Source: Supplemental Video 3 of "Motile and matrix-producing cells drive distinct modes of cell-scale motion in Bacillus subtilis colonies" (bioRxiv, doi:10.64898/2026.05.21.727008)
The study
B. subtilis colonies can contain both flagellated motile cells and cells that make extracellular matrix. The authors embed cell-sized beads in growing colonies and follow them as passive reporters of local motion, on soft (0.5%) and firmer (1.5%) agar, in wild type and in regulatory mutants locked into one cell type.

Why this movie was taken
It shows the raw bead assay in a ΔsinI mutant (NCIB3610 background), in which matrix genes stay repressed and all cells are expected to be motile, on 0.5% agar with MSgg medium. It is a single phase contrast view: the 1 µm beads are dark, and the grey and white texture is the dense layer of cells. There is no fluorescent reporter and no drawn track. The printed clock runs from 0.000 to 4.577 s over 200 frames, about 0.023 s apart. Scale bar 10 µm. The genotype is not printed in the frames; it comes from the caption and file order, and a similar movie exists for wild type.

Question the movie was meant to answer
How, if at all, do beads within a colony of this mutant move over a few seconds?

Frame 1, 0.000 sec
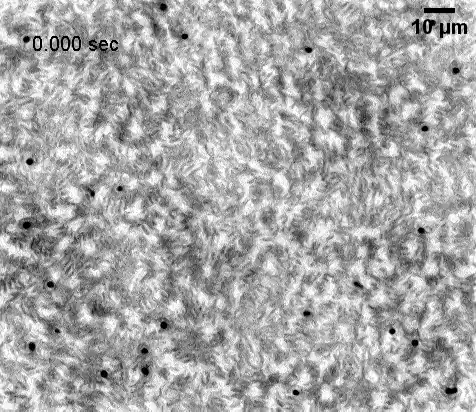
This is a crowded colony of rod-shaped B. subtilis in which, by genotype, every cell should be a swimmer. SinR normally represses the operons for exopolysaccharide and TasA fibres, and SinI relieves that repression in a subset of cells. Without SinI, SinR stays active, so cells should make little matrix to glue them together and should keep their flagella. Each flagellum is a helical filament turned by an ion-driven rotary motor, so a swimming cell pushes on fluid and neighbours. On soft, wet 0.5% agar there is probably enough liquid for that thrust to move material.

The beads, about a cell width across, have no motor and report the forces around them. Heat alone would make them jitter, a stiff matrix would cage them, active cells would carry them along persistent, changing paths, and bulk drift would move all of them together.

At time zero the cells form a continuous layer. Fine streaks lie parallel in small patches whose direction changes over several micrometres, suggesting local alignment of neighbouring rods without one colony-wide order. Roughly two dozen beads lie scattered through the layer, mostly single, so they sample many separate neighbourhoods. A few look elongated, which could be touching beads or blur from movement. One still frame cannot show whether the cells are swimming.

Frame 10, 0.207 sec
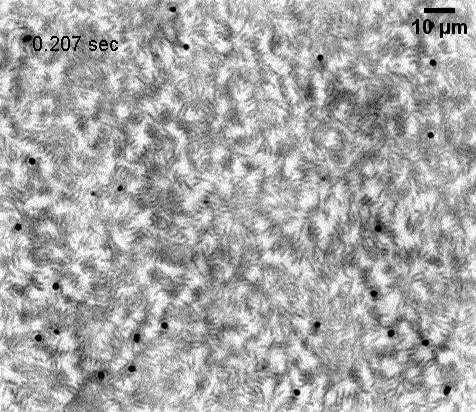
The cells are doing mechanical work on their surroundings. Over 0.2 s, heat would shift a free 1 µm bead by only about 0.6 µm in water, yet many beads travel 3–8 µm. One on the right is carried about 14 µm, roughly 70 µm/s, on a nearly straight path before it stalls. Flagellar thrust, shared among neighbouring rods and the liquid between them, is the probable source.

The flow is local: beads head in different directions, one reverses and another curves round, which rules out bulk drift. A touching pair near the edge turns by roughly a quarter turn, as shear or collisions would cause. The cell texture also rearranges too completely to match patch for patch, so the local alignment is short-lived.

Several beads hardly move, including two within a few micrometres of travelling ones. They are possibly stuck to the agar or lie outside the moving layer. One bead that first looked elongated was probably motion-blurred, since it moved fast at once and now looks round.

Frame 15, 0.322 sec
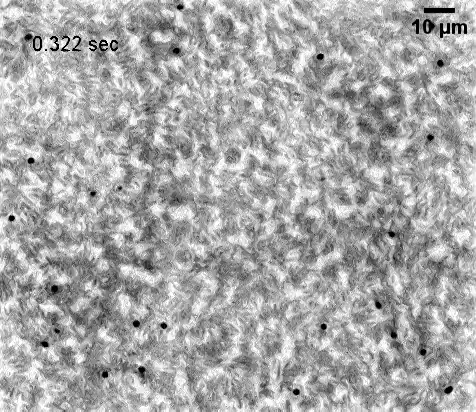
The swimmers keep stirring the layer, and their push arrives in short local bursts. One bead toward the right barely moves for about 0.07 s, then is carried nearly 5 µm, mostly in the final 0.05 s. A bead at the far left does the reverse, travelling about 3–4 µm before stalling. Heat would give roughly 0.45 µm over this interval. Such stop-and-go motion fits beads being handed between groups of co-moving cells that form and break up within about a tenth of a second, although direct collisions could contribute.

The flow changes over short distances. One bead shifts nearly 5 µm while another about 10 µm away stays put, and two near the top move in opposite directions, as expected for shear or a small vortex. The touching pair swings part-way back from its earlier turn with little travel, so the local shear on it has changed sense.

Several small, faint beads still hold position while their contrast fluctuates. They are probably attached below the moving cells, with the changing layer altering their image.

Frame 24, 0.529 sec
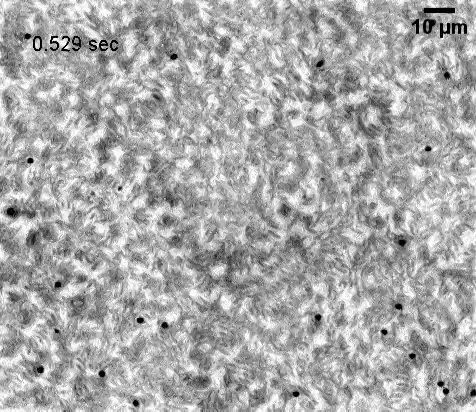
The swimmers' local flows now pull neighbours apart and also turn back on themselves. The bead pair near the lower right edge turns and then splits, ending about 3 µm apart, so the two were close neighbours, or overlapping at different depths, rather than firmly joined as earlier notes implied. Shear between adjacent streams would do this. Higher up, two beads about 10 µm apart travel in opposite directions.

A bead near the top is swept nearly 6 µm sideways and brought back to within about 2 µm of its start by 0.53 s, consistent with a passing eddy, though the surrounding flow cannot be seen directly. A bead near the lower edge waits, then jumps about 7 µm in 0.07 s, near 100 µm/s. Another, some 30 µm away, keeps a mainly downward heading for 8 µm over the whole 0.2 s, so some streams outlast the earlier tenth-of-a-second estimate.

The small fixed beads swell and fade without shifting, one vanishing, which supports cells streaming past beads held outside the moving layer.

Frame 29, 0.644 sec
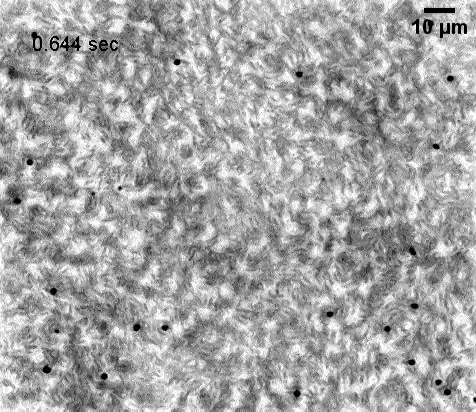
The swimmers keep driving separate local runs, and several beads on the right now happen to head the same way. Three beads there, about 20–35 µm apart, move rightward by about 4–5 µm, one speeding up from roughly 25 to nearly 60 µm/s. They could be riding one broad current: in confined *B. subtilis* suspensions flow can be correlated over about 50 µm (PMC9145994). But one of the three slants downward, a bead 9 µm from the fastest one moves only about 1.5 µm, and two more toward the lower right shift 1–2 µm on other headings. Chance agreement between separate small groups of cells explains this as well. It is not bulk drift, because a bead near the top runs leftward for 7.5 µm at a nearly steady 65–70 µm/s.

At the left edge, a bead hardly moves for about 0.05 s, then curves away nearly 4 µm, as if newly caught by passing swimmers. The split pair widens to about 4 µm, further evidence against a bond.

A small bead reappears, darkens and fades without shifting, so cells passing over or around a held bead probably change its contrast.

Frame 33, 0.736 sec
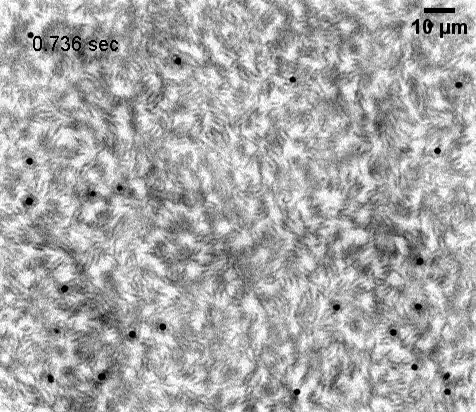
The swimmers' rightward pushes in the right half are now uneven and fan out, while thrust builds in other places. One bead there is carried about 2 µm in the first 0.023 s, near 100 µm/s, then travels only another 2 µm in the remaining 0.07 s. Others still head broadly rightward, but some drift upward and others downward. They may share a weak current, although separate groups of cells pushing a few beads roughly alike for less than 0.1 s would look the same.

On the left, one bead slows from about 70 to 30–35 µm/s, while another roughly 30 µm away lingers and then leaves rightward at nearly 70 µm/s. The slowing over several steps suggests a fading flow more than a single collision. Several full-sized beads move little beyond the 0.4 µm expected from heat, so they may be in temporarily quiet pockets. One member of the split pair stays put as the other moves about 3 µm, widening the gap to 5 µm.

The small held beads darken in place, again consistent with optical changes in the passing layer.

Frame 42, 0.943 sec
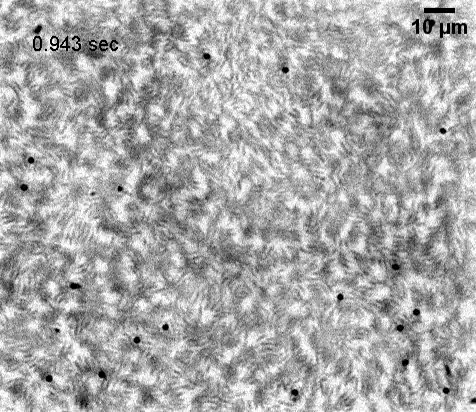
The swimmers in the right half no longer carry beads rightward together, and one bead there is now driven the other way. It lingers for about 0.1 s, then is swept leftward by 7 µm, reaching about 90 µm/s, while neighbours 10–20 µm away shift only 2–3 µm on separate headings. The cells pushing it have probably turned, or another group has moved in; such independence over 10–20 µm suggests that each group is small.

Flow directions also change abruptly. At the upper right, a bead waits for 0.05 s, climbs 6 µm at about 70 µm/s and then veers sideways almost at a right angle, as if passed between streams. On the left, one bead runs 5–6 µm rightward and springs back 2 µm within the last 0.023 s. The split pair's gap widens to 8 µm, narrows to under 5 and reopens to 7, so separation is not steady.

Near the top, however, a bead travels rightward nearly 10 µm over the whole 0.2 s, showing that some flows outlast this turnover.

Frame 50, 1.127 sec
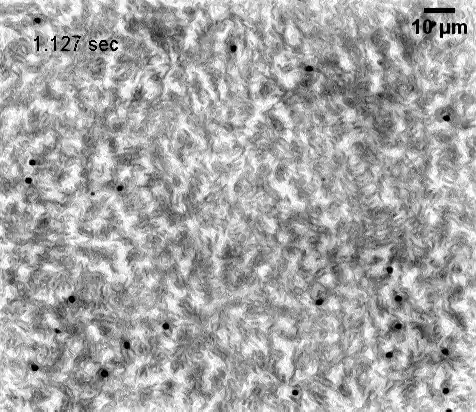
The swimmers now push several beads in the right half leftward, though not as one body. Four beads there shift about 2–7 µm that way at different moments: one moves early and stops, while another lingers for 0.1 s and then runs at about 75 µm/s. A fifth bead among them moves under 1 µm, and the travelling member of the split pair is driven almost straight up by 6 µm. This suggests separate passing groups more than a uniform stream. Near the top, two beads 26 µm apart still travel rightward by 8–9 µm, though one turns sharply upward.

On the left, a bead rises nearly 3 µm, then is driven back more than 7 µm, as if caught by a new flow.

Three full-sized beads end within 0.15–0.4 µm of where they began, less than the 0.5–0.6 µm expected from heat. They are probably held, not merely in quiet pockets as I suggested. One belongs to the split pair, so the gap's growth to nearly 13 µm needs only one stream carrying its partner away.

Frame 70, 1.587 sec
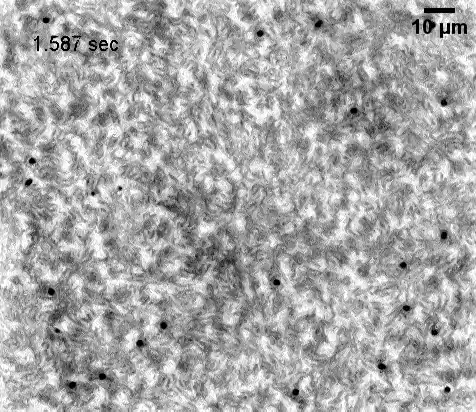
The swimmers on the right no longer push mostly leftward. From about 1.4 s several beads there rise together, some covering 6–8 µm in 0.09 s, while one reaches nearly 20 µm of travel up and outward in 0.3 s. Farther in, another bead still runs leftward, 15 µm in total, and one lower down is pushed left and slightly down, so the turn is local.

Higher up, a bead is swept 20 µm on a nearly constant diagonal, briefly near 100 µm/s or more before slowing. On the lower left, two beads about 25 µm apart are driven oppositely, 8 and 13 µm, suggesting counterflowing streams.

At the left edge, a bead swings out nearly 5 µm, loops round and returns within about 0.5 µm of its start. A passing eddy could do this; a loose tether is possible. Its neighbour, 6 µm away, never leaves its spot, although heat alone would give about 0.9 µm.

A nearby full-sized bead shrinks to a dot without shifting, so apparent size is an unreliable guide to which beads are held.

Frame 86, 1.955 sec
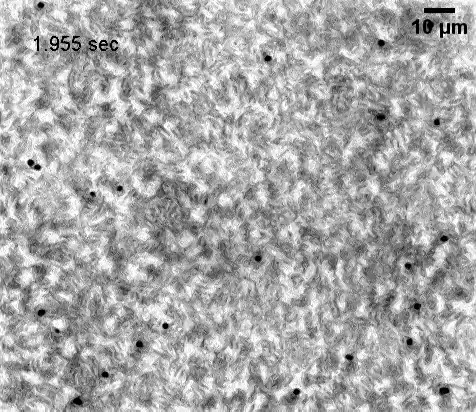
The swimmers' upward push on the right has given way to opposing flows. Two beads near the upper right travel about 9 and 21 µm rightward, the longer run broken by a near-stall of 0.07 s, while two lower down go leftward 8 and 11 µm. Between them, one bead rises 4 µm, falls 9 and climbs back to within about 1 µm of its start, so activity can be strong where net transport is almost nil. Near 1.62 s every moving bead and the cell pattern jump at once, probably because a frame is missing, so this is not a colony-wide burst.

On the lower left, a bead sweeps a single-handed arc some 20 µm long, the clearest sign yet of an eddy, probably about 10 µm across. It passes within about 3 µm of a small bead that does not move, again suggesting that the latter is anchored outside the flow.

The flows also bring beads together. A bead entering at the lower right edge reaches a nearly stationary one and lingers beside it. At the left edge, the looping bead moves nearly 4 µm, then creeps to under 3 µm from its still neighbour without swinging back, which weakens the tether idea.

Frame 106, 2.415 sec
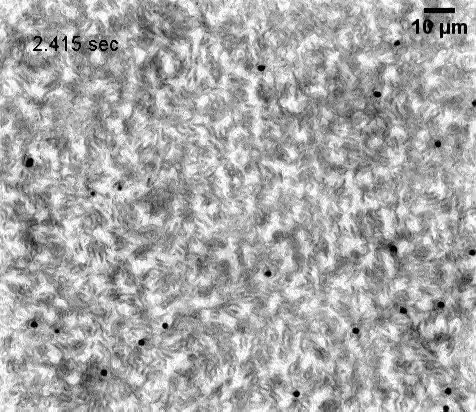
The swimmers' opposing flows now draw beads together and part them again. At the right, two beads about 12 µm apart converge from above and below to about 5 µm by 2.25 s. The lower one then keeps climbing while the upper is swept rightward, leaving them about 12 µm apart side by side. Cells stretching the layer could do this, but two beads taken up by different groups would look the same. Farther up, one bead rises about 14 µm at roughly 85 µm/s while another, about 10 µm away, descends, suggesting strong shear.

Pushes also reverse quickly. A bead at the upper right goes out about 10 µm, then is driven back about 6 µm within 0.07 s. With almost no inertia at this scale, a bead stops or turns as soon as the local flow does, so the cells driving it must have changed heading or been replaced.

At the left edge, the formerly looping bead closes on its still neighbour and remains there for about 0.3 s, perhaps stuck or overlapping it at another depth. Three full-sized beads at lower left shift about 1 µm or less, again suggesting that they are held.

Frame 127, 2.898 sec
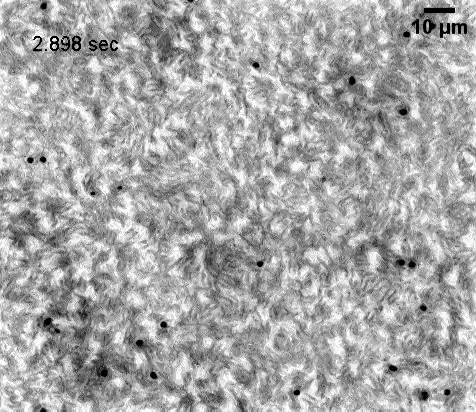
The swimmers now drive two beads at the upper right round curves of opposite sense. One rises about 14 µm, turns left and descends, anticlockwise, while a second runs left, climbs and bends back right over nearly 30 µm, clockwise. Bacterial vortices can settle into neighbours of opposite rotation when *B. subtilis* suspensions are confined between pillars (PMC6203773), but two paths in a changing flow only hint at this here. Another jump of all moving beads and the cell pattern at once, near 2.7 s, is probably a second missing frame.

Contacts between beads come undone. At the left edge, the looping bead peels off its still neighbour after 2.67 s and reaches 4 µm away, so it was not permanently stuck, as I had suggested it might be. The lingering bead at the lower right also leaves, by over 7 µm.

Quiet and driven phases alternate. A lower-left bead hovers, then leaps nearly 9 µm in 0.09 s, stopping about 4 µm from a small bead that never shifts. The three full-sized beads nearby still end within 1 µm of where they began, strengthening the case for holding.

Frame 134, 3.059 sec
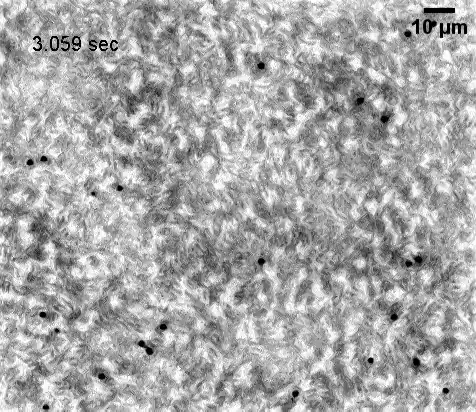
The swimmers at the upper right now carry two beads together for a moment. They close from about 20 to 11 µm apart by 2.99 s, one run leftward at nearly 80 µm/s, then both descend 3–4 µm side by side. One turns clockwise and the other anticlockwise, but each is the reverse of the turn it made before. The earlier opposite curls were therefore not a standing vortex pair; the flow there has reorganised within about 0.2 s.

At the lower right, two beads run leftward 8 and 10 µm, one slowing and the other holding near 65 µm/s. A third climbs 11 µm, fastest at the start, while a bead initially 7–8 µm away shifts under 1 µm. A close pair 15 µm above drifts the opposite way and turns, so shear separates these groups of cells.

At the lower left, a bead is driven up 8 µm and slows beside one I called held, possibly because that bead obstructs the flow. Another of that trio shifts 1.3 µm, above the 0.5 µm expected from heat, so "anchored" was too strong: it may be only loosely held.

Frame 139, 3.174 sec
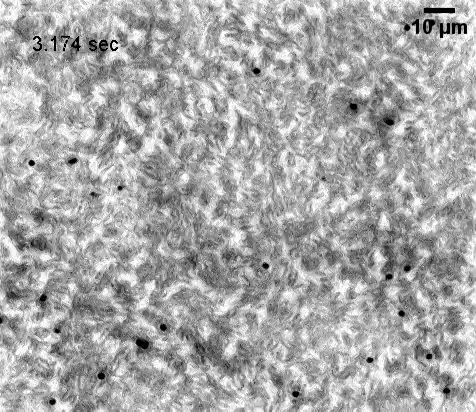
The swimmers have now set up a strong new stream at the left edge, which carries off the formerly looping bead. It runs about 9 µm on a shallow arc, speeding up from roughly 50 to over 100 µm/s, and ends about 14 µm from its still neighbour, which makes a tether very unlikely. Below, another bead waits about 0.05 s, then is pushed up 5 µm, while a small bead 7 µm from its starting point does not move.

The shared descent at the upper right has come apart. Its two beads first descend together, then one turns back rightward and their gap widens from about 10 to 12.5 µm. Lower on the right, the close pair is swept leftward 8 and 4.5 µm, doubling its gap, as two beads farther down go rightward. This is shear between opposed groups of cells.

The bead that slowed beside the held trio creeps 2 µm to touch or overlap one of them, so local flow there is weak or obstructed.

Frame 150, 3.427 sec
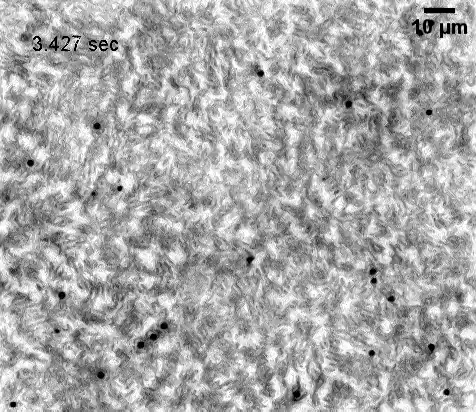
The swimmers keep gathering and redirecting their thrust: the stream that carried off the left-edge bead is turning upward and fading. That bead covers another 15 µm or so, curving anticlockwise as it slows from about 100 to 20 µm/s, now far from its still neighbour.

Lower on the right, the close pair first spreads from about 6.5 to 9 µm as its lower member sinks. From about 3.33 s that bead is driven straight up by 7 µm at nearly 80 µm/s, and its partner arrives above it on a leftward run, leaving the pair only 3 µm apart. A bead below is pushed at a similar speed but mostly leftward, so these pushes probably come from separate groups of cells. At the upper right, one bead runs rightward about 13 µm, then stops within 0.05 s, doubling the gap to its former companion.

The bead touching one of the held trio separates slowly and ends midway between two of them, about 4.5 µm from each. It was therefore not stuck; its speed, near 15–20 µm/s, exceeds heat but fits weak or obstructed flow.

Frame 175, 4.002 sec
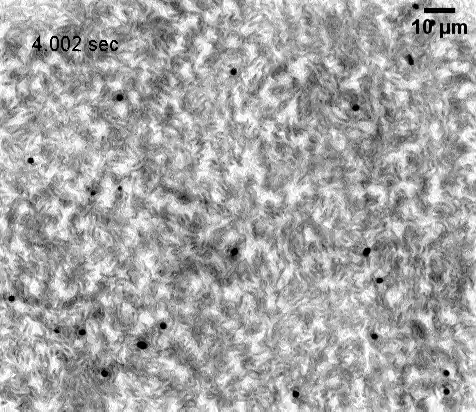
The swimmers push several beads on the right up and leftward after a spell of local milling. Until about 3.82 s the beads there mostly change heading; then three, spread over nearly 30 µm, move that way, two at roughly 45 µm/s and the close pair's image at about half that. A fourth, toward the corner, goes down and rightward meanwhile, so a single wide stream is doubtful. The pair has shown as one enlarged spot since about 3.5 s, so its members are touching or overlapping, unless one has left focus.

A bead farther up hovers and sags, then climbs about 20 µm, mostly at 60–80 µm/s, while another some 25 µm away sinks about 4 µm late on. Near the lower right corner, one bead curves anticlockwise to within 6 µm of a bead that moves under 0.5 µm, although heat alone would give about 1 µm, so the latter is probably held.

At the lower left, the bead between the held ones wanders in 2–3 µm steps, then returns to overlap the one it touched before. That favours weak, shifting local flow over capture. Nearby, another bead alternates pauses with 6 µm pushes.

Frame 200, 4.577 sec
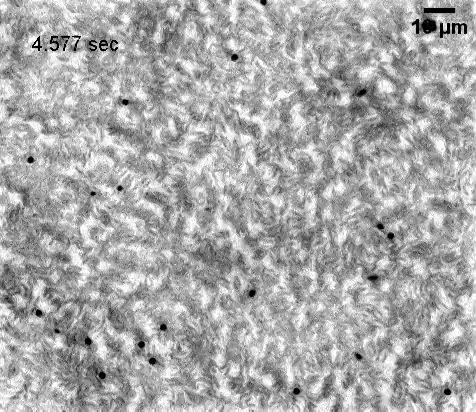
The swimmers on the right send neighbouring beads off on separate, curling paths, and their activity shows no sign of fading by the movie's end. The enlarged spot opens into two beads by 4.19 s, so it was a pair touching or overlapping. The likeliest tracing then separates them by about 15 µm, while a third bead follows a clockwise arc of more than 30 µm round to within 5 µm of one of them. Below, another bead runs leftward about 12 µm, stalls, and is later driven back more than 10 µm, as if a second group replaced the first. A missing frame near 4.03 s probably exaggerates the start of that run, whose speed is nearer 110 µm/s.

At the lower left, the bead overlapping the held one leaves by 4.19 s and then idles 5–6 µm away, further evidence against capture. Several held beads still do not shift, including the corner bead whose visitor was swept away.

So cells here keep mixing the layer through short-lived, unsteady flows. Whether lack of matrix permits this needs the wild-type comparison.

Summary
Without SinI, SinR should keep matrix operons off, leaving flagellated cells with little matrix between them. Their thrust, passed through neighbours and liquid, probably moved the beads here. By 0.207 s beads had travelled several times farther than heat allows, in different directions, which excludes bulk drift. The layer then kept reorganising. Mobile beads moved at a median of about 32 µm/s between frames; about a quarter of steps exceeded 50 µm/s and about 2% exceeded 100. A bead's heading was mostly forgotten within about 0.05–0.1 s, though single runs could last up to about 0.5 s. Several beads sometimes moved alike, as on the right at 0.644, 1.127, 1.4–1.6 and 3.82–4.0 s, but agreement between beads more than about 10 µm apart was no greater overall than chance, and motion of the cell pattern lost correlation within about 9 µm. The flows therefore look small and brief, with no sign of lasting wide streams. Some beads barely moved throughout, probably held. Speeds did not decline by 4.577 s. Three moments when everything jumps (about 1.62, 2.70 and 4.03 s) are probably missing frames, not bursts.

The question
The movie answers this clearly for most beads: they are carried actively in runs, turns, reversals and pauses. Motion is nearly ballistic over the first few hundredths of a second (mean squared displacement growing about as time to the power 1.6–1.8) and approaches ordinary diffusion by about 0.5 s. Such a crossover, over longer times, is known for tracers in *B. subtilis* suspensions (PMC9145994). The interval 0.000–0.207 s shows motion beyond heat; 0.736–0.943 s shows a local reversal; 1.587–1.955 s shows an arc about 20 µm long. A minority stay put, such as those beside moving beads at the lower left; their spread levels off near 0.5 µm instead of growing as free diffusion would.

It answers only partly for mechanism. Flagella and cell type are not labelled, and individual cells cannot be followed. In the wild-type movie of this study most trackable beads hold still, and the few movers go at a median of roughly 13–26 µm/s. That contrast is suggestive only: the beads are few and the imaging differs. Tracks across many colonies are needed to assign the motion to the mutation.

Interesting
1. Beads sometimes reach 100–130 µm/s in single steps, faster than the roughly 20 µm/s of free-swimming *B. subtilis* (PMC9145994). Groups may drive jets faster than one cell. Confidence is moderate, because fast steps are few and a bead could be misidentified. Faster imaging of sparsely labelled cells and beads would test it.

2. Held beads are common at the left and lower edge, and one lower-left bead moves until about 1.45 s and then stays within about half a micrometre apart from brief contacts with visiting beads. Beads may lodge in agar or in a quiet basal layer, creating two transport populations. Confidence is moderate for holding and for this one capture, low for where they are held. Confocal depth imaging and non-stick bead coatings would test it.

3. The flow patches seem only a few cell lengths wide, much smaller than the roughly 50 µm correlation length reported for *B. subtilis* turbulence in a microchannel (PMC9145994). A thin layer dragging on the agar might limit them, and would mix nutrients or signals only locally. Confidence is moderate, because cell-pattern tracking is noisy and close bead pairs are few. Velocity mapping of labelled cells in layers of different depth would test it, with a paralysed-flagella (*motA*) mutant testing whether motors drive the flow.

